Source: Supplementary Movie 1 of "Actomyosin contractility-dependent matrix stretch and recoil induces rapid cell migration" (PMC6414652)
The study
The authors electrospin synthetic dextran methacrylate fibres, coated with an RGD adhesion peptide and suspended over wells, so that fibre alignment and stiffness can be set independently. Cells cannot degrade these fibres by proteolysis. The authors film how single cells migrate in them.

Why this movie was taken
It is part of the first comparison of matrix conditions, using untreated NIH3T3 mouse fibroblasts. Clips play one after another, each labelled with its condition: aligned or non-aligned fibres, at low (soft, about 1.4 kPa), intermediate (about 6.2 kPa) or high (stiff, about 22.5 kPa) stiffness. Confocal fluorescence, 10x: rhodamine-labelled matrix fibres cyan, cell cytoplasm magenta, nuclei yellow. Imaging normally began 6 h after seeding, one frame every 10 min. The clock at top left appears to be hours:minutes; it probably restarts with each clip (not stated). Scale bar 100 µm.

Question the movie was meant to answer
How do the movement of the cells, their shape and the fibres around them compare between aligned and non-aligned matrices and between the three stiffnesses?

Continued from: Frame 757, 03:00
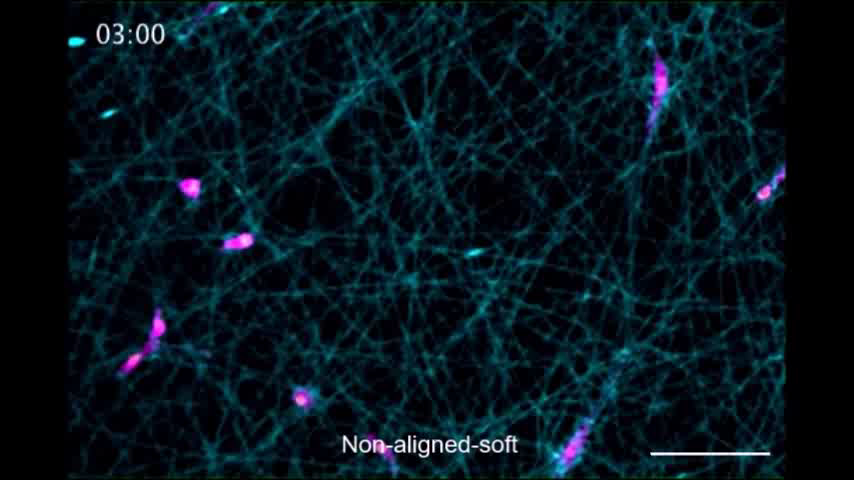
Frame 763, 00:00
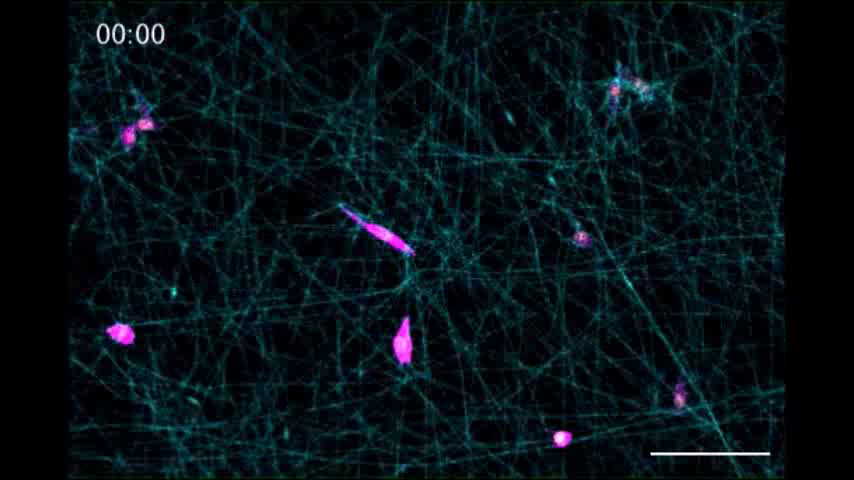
A fifth clip starts here with different fibroblasts in another non-aligned network, so nothing carries over from the soft one. This frame has no condition label; the stiffness order so far would make it intermediate.

If so, traction can still gather randomly oriented fibres, at least locally. Two cells at the upper right sit in a dense fibre clump, and a touching pair at the upper left has a little matrix bunched beside it; either pair could be recent daughters or cells that met. A central spindle of about 75 µm and a teardrop-shaped cell below it both point toward a node where fibres bend and converge. They are probably pulling on shared strands, which would couple them mechanically across roughly 50 µm.

Most other cells are compact, with little fibre gathered. A long, straight bundle passes close to two of them, offering a possible local track, but no cell is stretched along it, so it may be pre-existing. Later frames must show whether the node is under active tension.

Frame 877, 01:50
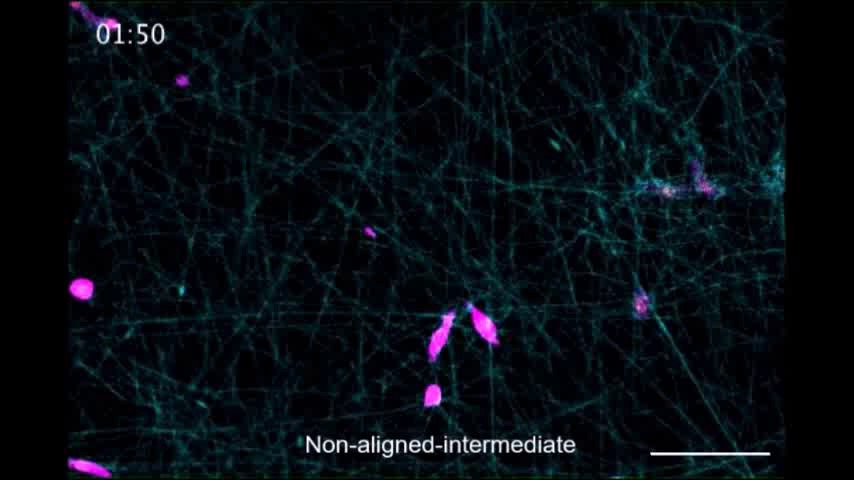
Fibroblasts in this network, now labelled intermediate, combine slow pulling with faster release. The central spindle's body advances about 45 µm by 01:10 while its tail stays anchored. By 01:40 it spans roughly 150 µm, and by 01:50 it has shortened to about 45 µm, leaving a cytoplasm-labelled piece on the tail's path, so the tail probably tore. The body moves about 20 µm in that step, but the fibres beside and ahead of it shift about 16 µm the same way: the relaxing network seems to carry the cell more than the cell moves over it.

The teardrop cell rounds by 00:10, forms two equal lobes by 00:30 and separates by 01:20, most likely dividing; the upper daughter then stretches toward the node. The node's curved fibres stay bent throughout the rounding and relax only as the spindle moves past, so the spindle, not a shared pull, mainly held them.

The upper-right pair drags its clumps about 85 µm and by 01:50 lies on a newly straightened strand band, suggesting tension between cells. Another cell reverses after 00:50, leaps about 40 µm between 01:10 and 01:20 as the fibres bunched behind it spread, and then creeps down beside the long bundle, which may or may not be guiding it.

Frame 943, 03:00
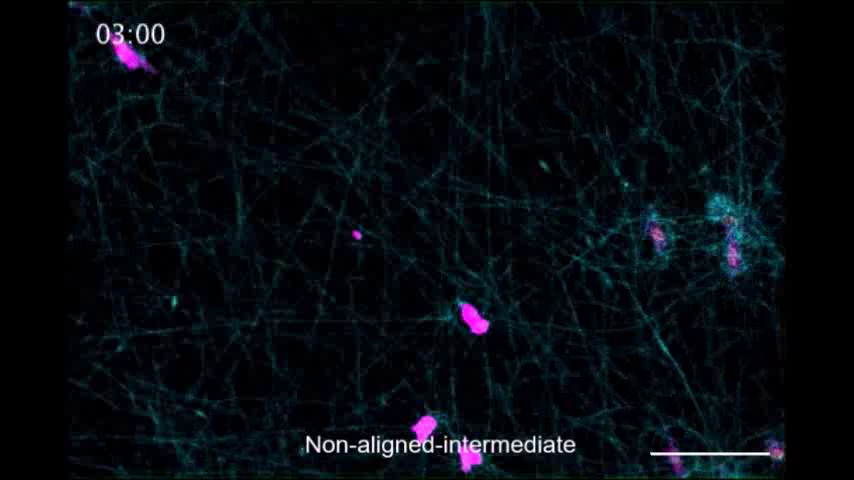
Fibroblasts in this network again alternate slow pulling with sudden release, and the central cell is probably dividing. It rounds up by 02:20 while fibres stay bunched at one pole, and forms two roughly equal, still-touching lobes by 02:40.

The two daughters from the earlier division reconverge by 02:00 into a continuous column about 75 µm long, holding fibres at the node. Between 02:30 and 02:40 the node end lets go: the upper end shifts about 60 µm and the lower about 35 µm in one step, both away from the node, and the curled fibres beside them vanish. By 03:00 they are clearly two cells again, so this was contact, not fusion.

The upper-right pair springs from about 35 to 80 µm apart by 02:00, consistent with opposing pulls winning. The right-hand cell then condenses matrix with a clump coming in from the edge and stretches across the former band.

The cell beside the long bundle leaps about 50 µm by 02:20 and diverges from it, so the bundle is not its track.

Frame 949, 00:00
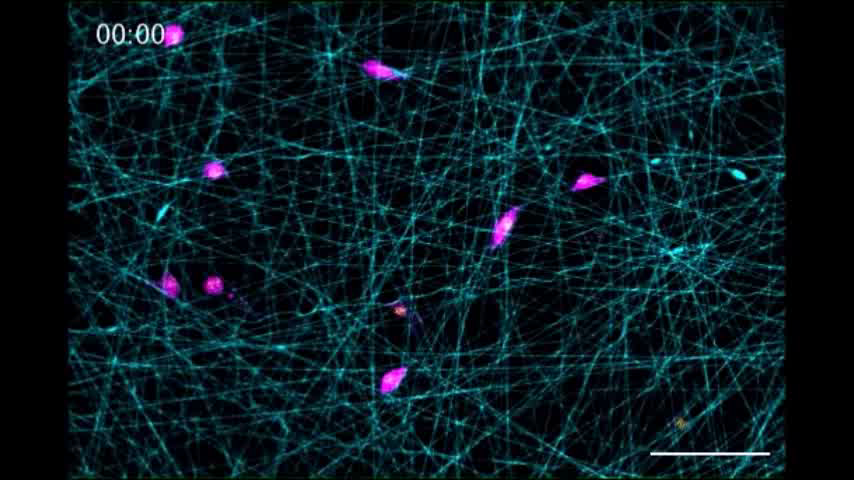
A sixth clip starts with different fibroblasts in a third non-aligned network. It has no condition label yet; by the order so far it should be the stiff matrix. The fibres support that reading, because most run straight past the cells in every direction, without the clumps and cleared gaps around cells in the softer clips. Traction is probably too weak to gather these fibres much.

The cells are short: the longest are spindles of roughly 40 µm, and several are round. None matches the 75–90 µm spindles seen early in the aligned stiff clip, so firm anchorage alone may not elongate fibroblasts without a shared track. Each may instead grip fibres pulling in competing directions, though the round cells could simply be poorly spread. One round cell has small cytoplasm-labelled spots beside it, possibly shed tail remnants.

At the right, fibres converge on a bright node with no visible cell, so convergence alone does not prove current pulling; it may be a fabrication feature or left by a departed cell.

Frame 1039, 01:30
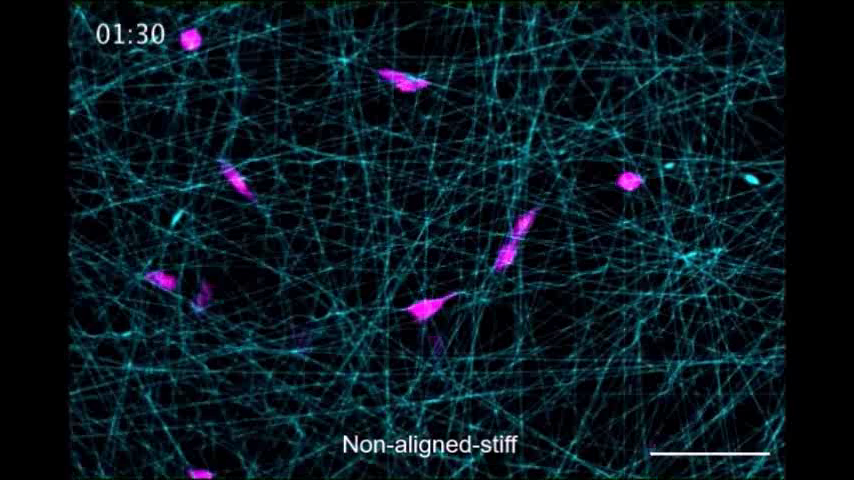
Fibroblasts in this network, now labelled stiff, crawl and change shape without visibly gathering the matrix: once shared drift is discounted, fibres stay straight around them. The lowest cell travels farthest, climbing about 65 µm, mostly at about 1 µm/min with no slingshot leap. By 01:30 it has stopped advancing and turned, with thin processes along a transverse strand, so crossings probably let a cell switch tracks. It meets the small nucleus-labelled body, perhaps debris or a dying cell, which can no longer be told apart.

Other cells elongate: the left round cell spreads to about 45 µm and the central cell to about 60 µm, both with little net travel. I was therefore too quick to suggest that elongation needs a shared track. The right-hand cell also stretches to nearly 60 µm, then rounds toward its front between 01:10 and 01:30, through rear release or possibly mitotic entry.

The lower-left cells shift about 20 µm, one fading as if leaving the focal plane. The empty fibre node persists unchanged, favouring a fabrication feature.

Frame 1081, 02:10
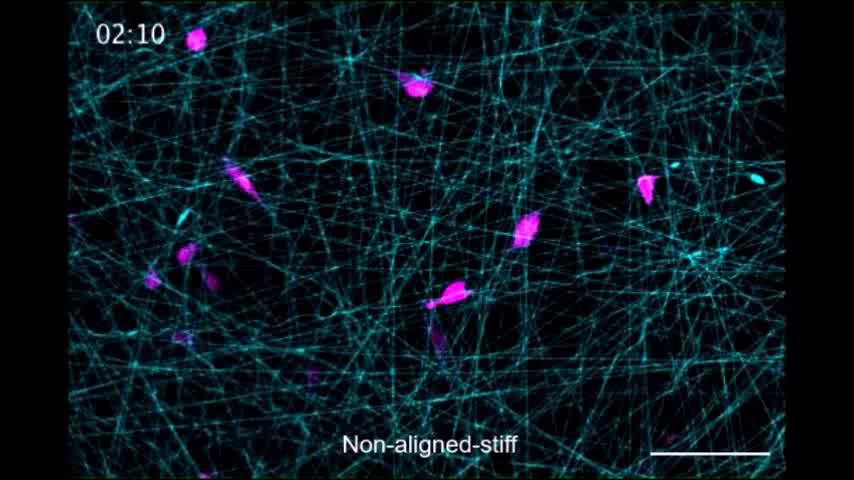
Fibroblasts here let go at one end and pull toward the end that holds, while the stiff fibres stay straight. The central cell shows this best: its upper end stays put after allowing for shared drift, but its lower end retracts about 20 µm, mostly between 01:50 and 02:00, shortening it from about 60 to under 40 µm. No fibre clump springs open, so the recoil is probably in the cell's own actomyosin cortex. The upper cell likewise rounds toward one end, leaving a thin tail.

The climbing cell does switch tracks: its body moves into its transverse process, fastest by 01:40, and travels about 20 µm along that strand. The knob behind it at 02:10 could be its tail or the small neighbouring body.

The right-hand cell shifts about 12 µm and respreads into an angular shape without dividing, which weakens my mitosis suggestion. At the lower left, a body moves nearly 30 µm away from a fainter piece, either a shed tail or a second cell. The left spindle and upper round cell hardly change.

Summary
NIH3T3 fibroblasts grip the RGD-coated fibres and pull on them by actomyosin contraction; in a companion movie of the study, aligned intermediate fibres shift far less when myosin is inhibited with blebbistatin. Because the cells cannot cut the fibres, the outcome depends on whether matrix or anchorage yields.

In aligned soft fibres, cells gathered loops and cuffs, crept, then jumped when a rear attachment failed (02:00–02:20). Aligned intermediate fibres stored tension too: one cell leapt about 65 µm as its clump dispersed and the fibre remnant recoiled the other way (01:20–01:30), and another was thrown about 100 µm backward (02:30–02:40). Neighbours later converged through looped, shared fibres (by 03:10). Aligned stiff fibres stayed straight while cells spread, rounded abruptly and mostly crawled, with one fast tail retraction by 02:50.

In non-aligned soft fibres, cells moved in many directions, reeling in fibres and letting them go with little leaping (to 03:00). Non-aligned intermediate fibres were gathered locally, with sudden releases at 01:40–01:50 and 02:30–02:40. In non-aligned stiff fibres, cells crawled and switched strands without visible recruitment (to 02:10). Several cells probably divided in the non-aligned soft and intermediate clips.

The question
The movie answers partly. Alignment sets direction: aligned cells moved mainly along the fibre axis in both directions, non-aligned cells in many. Stiffness governs remodelling: after shared drift is removed, patches of fibres shift more than 4 µm in 10 min at about 14% of sites in aligned-soft, 21% in aligned-intermediate, 4% in non-aligned-soft and 20% in non-aligned-intermediate, but at none in either stiff clip. Less remodelling on stiffer fibres of this material was also measured with endothelial cells (PMC6327038). Movement shifts accordingly, from recruitment and recoil towards gradual crawling, most clearly in aligned fibres; soft and intermediate cannot be ranked from one field each. Shape is less decisive: the most persistent long spindles are in aligned-stiff, but cells in every condition lengthen and shorten, and one in non-aligned intermediate reached about 150 µm. With few cells per condition, speed and persistence cannot be ranked either.

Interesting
First, recoiling matrix may help propel cells, and not always forward. In aligned intermediate fibres at 01:20–01:30, cell and fibre remnant sprang apart; at 02:30–02:40 a cell was flung back over fibres it had gathered. In a companion movie filmed every second, a cell in the same kind of matrix shifts about 20 µm between two frames, front included, which favours fibre recoil over contraction of the cell itself. I am fairly confident. Cutting the rear fibres by laser, and inhibiting myosin after the fibres are loaded, would separate the two.

Second, shared fibres may tow neighbours. The round edge cell moved toward a recruiting cell without visibly elongating (aligned intermediate, 01:30–03:10). I am moderately confident; active crawling or attraction remains possible. Beads on the fibres, non-contractile neighbours and severed connecting fibres would test this.

Third, fast cells may tear off their tails. Cytoplasm-labelled pieces lay behind shortening cells in aligned stiff (02:50) and non-aligned intermediate (01:50) fibres. This could mean adhesions outlast the tail's strength. A higher-magnification companion movie in aligned intermediate fibres shows a paxillin-rich tail piece staying on the matrix as the cell leaves, so such tearing is real there; for the small pieces here my confidence is moderate, because small cells or out-of-focus parts look similar. Lower RGD density should reduce shedding.

